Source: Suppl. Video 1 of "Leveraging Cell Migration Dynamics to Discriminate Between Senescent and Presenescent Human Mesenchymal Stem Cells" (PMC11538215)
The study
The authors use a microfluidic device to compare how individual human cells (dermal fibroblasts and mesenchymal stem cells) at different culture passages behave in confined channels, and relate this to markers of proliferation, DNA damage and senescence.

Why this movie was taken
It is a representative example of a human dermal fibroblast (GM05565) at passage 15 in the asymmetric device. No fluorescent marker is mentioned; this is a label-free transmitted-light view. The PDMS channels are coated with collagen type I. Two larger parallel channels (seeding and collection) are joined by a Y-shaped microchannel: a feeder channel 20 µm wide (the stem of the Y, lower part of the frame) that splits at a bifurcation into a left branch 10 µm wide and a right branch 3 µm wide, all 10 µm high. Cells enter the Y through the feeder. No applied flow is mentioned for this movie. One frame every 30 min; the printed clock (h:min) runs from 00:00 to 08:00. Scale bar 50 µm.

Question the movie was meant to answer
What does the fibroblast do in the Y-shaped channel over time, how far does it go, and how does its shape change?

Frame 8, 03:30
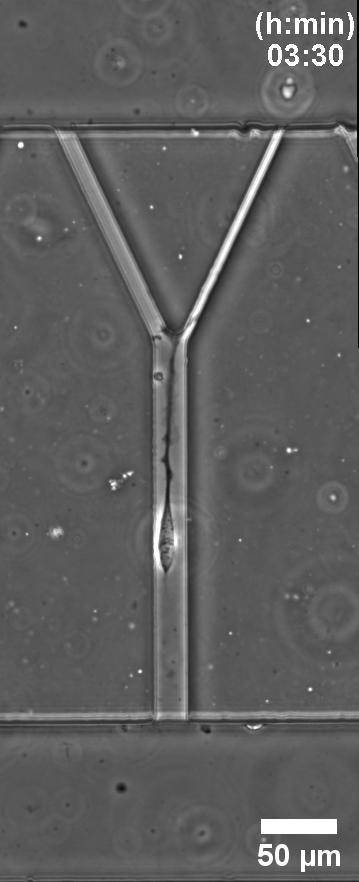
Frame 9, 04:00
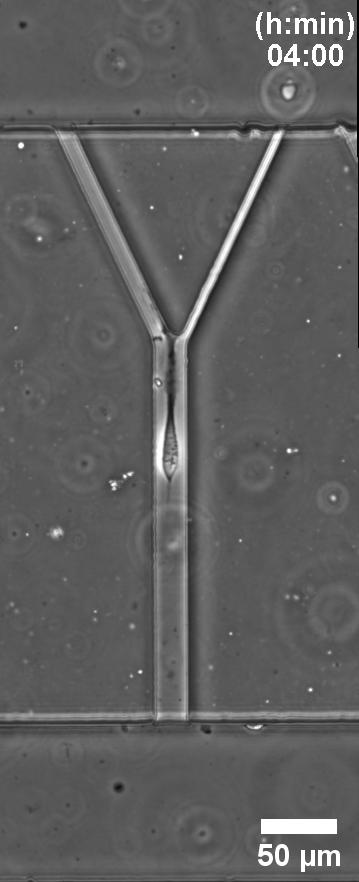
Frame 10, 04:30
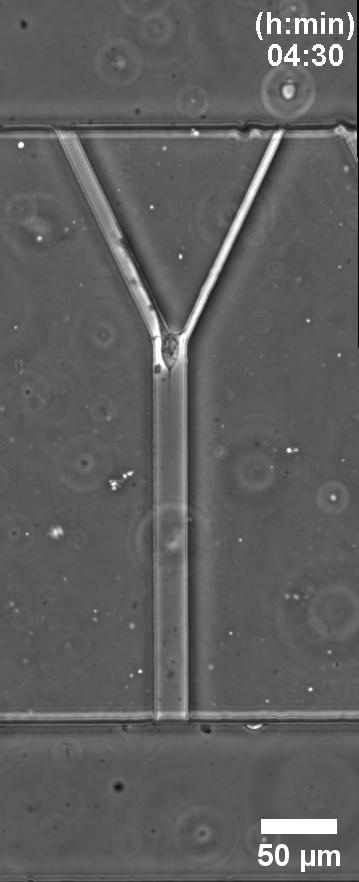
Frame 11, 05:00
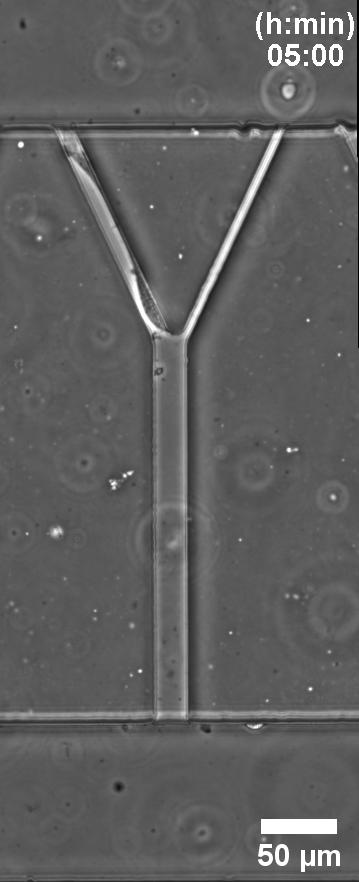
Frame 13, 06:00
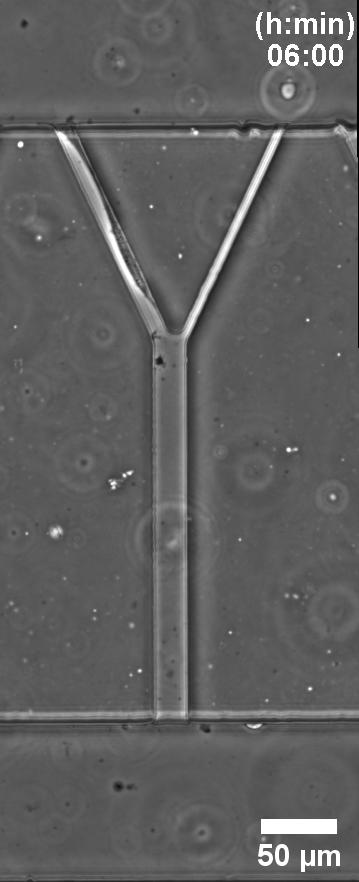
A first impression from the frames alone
The losing front enters the narrow branch first, keeps lengthening as the body turns away, and is withdrawn late. Seen: a thin process enters the 3 µm branch by 03:30, before a process is clear in the 10 µm branch at 04:00. It is traced to about 20 µm at 04:00-04:30 and as a faint dotted line to about 40 µm at 05:00, when the body is already turning into the wide branch. It is nearly gone at 05:30 and absent at 06:00. Inference: front entry does not set the route; the commitment may come when the body, probably with the nucleus, meets the openings. Growth of the losing process could be persistent protrusion, or passive drawing-out of an anchored tip into a beaded tether. The two differ in whether the tip moves or only the base recedes. Caution: the trace is faint inside a bright narrow channel.

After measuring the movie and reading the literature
Losing cell arm outlasts the turn, then retracts
In one crawling skin cell at a fork, a thin arm went into the narrow channel first, shortened or paused, reached further in while the cell was already moving into the wide channel, and was pulled back only after the cell body had gone.

What cannot be tested comes first: there is no label and only one frame per 30 min, so neither the cause of the late growth nor the moment of commitment is shown. One cell took a branch; all claims are about it.

As this fibroblast nears the fork it feels out both exits. The faint arm in the 3 µm branch is real. With the narrow branch aligned to itself, no arm is seen before 03:30 and nothing robust from 06:00. It enters first: at 03:30 it is solid to 15 µm, with a real separate spot at 30 µm, while the wide arm is 6.5 µm at most.

'Keeps lengthening' needs correcting. At 04:00 the narrow arm reaches 17-18 µm, so it paused or shortened as the wide arm grew to 33 µm. At 04:30 its length is 18 to 28 µm depending on the detector. At 05:00 it clearly reaches 38 µm, and by 05:30 little more than a stub remains. By 05:00 the body lay in the wide branch, so withdrawal followed the turn.

A receding base cannot give a longer reach from a fixed wall. The arm's summed darkness also more than doubled between 04:00 and 05:00, and the later track would have been seen earlier at 35% contrast. Active advance is favoured at about 65%. A still fainter thread remains possible, all the more because a 05:00 bead lies where the 03:30 spot was.

The reader's view of commitment is weaker. First entry did not set the route, but the wide arm had the lead by 04:00, with the body about 85 µm below the fork. Arm dominance foreshadowed the turn before body or nucleus met the openings.

Video 2, the only other fibroblast, does not repeat the key point. By eye it tries the wide branch, then sends a beaded arm about 116 µm into the narrow branch and leaves a still fragment there. Its attached narrow arm then shortens before or as the wide arm grows. It shows only that a long arm need not bring the body.

In what I read and in Figs 1-5, the paper plots only final branch entry. The nearest known result is in neutrophils, whose losing front moves forward until late; seesaw arms and multi-exit probing are also known. What is left is a fibroblast, unequal widths and withdrawal after the body has gone: a modest, single-cell case.

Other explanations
1. Passive drawing-out of an anchored tip. For: beaded thread, body leaving. Against: reach from a fixed mark rises to 05:00. About 10% as sole cause.

2. A thread to 30 µm or more persisted unseen from 03:30 and became visible at 05:00. For: real spot at 45-47 px at 03:30 and a bead at 44-48 px at 05:00; invisible links between beads in Video 2. Against: the spot's place is blank at 04:00 and 04:30 (-2.2, -3.8; worst control -4.6), tracks at 35% contrast would be seen, summed darkness rises, and 50-60 px is dark only at 05:00. A thread below 25-35% contrast is not excluded. About 20%.

3. Debris or channel texture. Against: absent before and after, appears with the cell. Under 3%. The 03:30 spot alone could be a passing particle.

4. Detached fragment at 05:00. For: Video 2 leaves one. Against: that one stays for hours; this trace goes within 30 min and leaves a stub at the entrance. About 5%.

These four and the best reading compete over the late arm. A separate question is whether body or nucleus sets the route: about 20% in this cell, since the arm asymmetry came first; no nuclear label, untested.

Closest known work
Nearest: PMC10150694 (opened, passages). HL60 neutrophil-like cells in symmetric forks commit late; the losing front keeps moving forward, more slowly, until it stalls and retracts about 90% of the way through. Same: a losing front that still advances, then late withdrawal. Differs: neutrophils, equal branches, retraction ends the contest. Left as new: a fibroblast, unequal widths, withdrawal after the body is already in the other branch, in one cell.

PMC12757058 (opened, passages): seesaw oscillations of competing arms in macrophages and endothelial cells on networks. Differs: cell type, no unequal widths.

PMC7265309 (opened, passages): dendritic cells put protrusions in all four channels and retract all but one; failed retraction ruptures cells, like the fragment in Video 2. Differs: fast amoeboid cells under chemokine.

PMC6744572 (opened, passages): MDA-MB-231 cells at 12/7 µm forks choose the wide path about 70% of the time and probe more when entering the narrow. In those passages I saw no arm order or lengths.

PMC7217284 (nuclear gauge): tried, not in the open collection.

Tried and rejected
Channel texture, drift and fixed debris: rejected by registration on the branch, control frames and null regions. Pure tether with a fixed tip: disfavoured. Faint line along the wide branch at 02:00-03:00: wall misregistration. Frame 2 hit at 42 µm: failed the stricter test. Video 2 as a repeat of late growth: tested and not found. The Video 2 detector missed the small early wide-branch arm at 03:00-03:30, seen by eye in a check, so its 'none' entries for small wide arms are not evidence of absence. Late narrow segments there, other than the fragment, include registration residue and were not used.

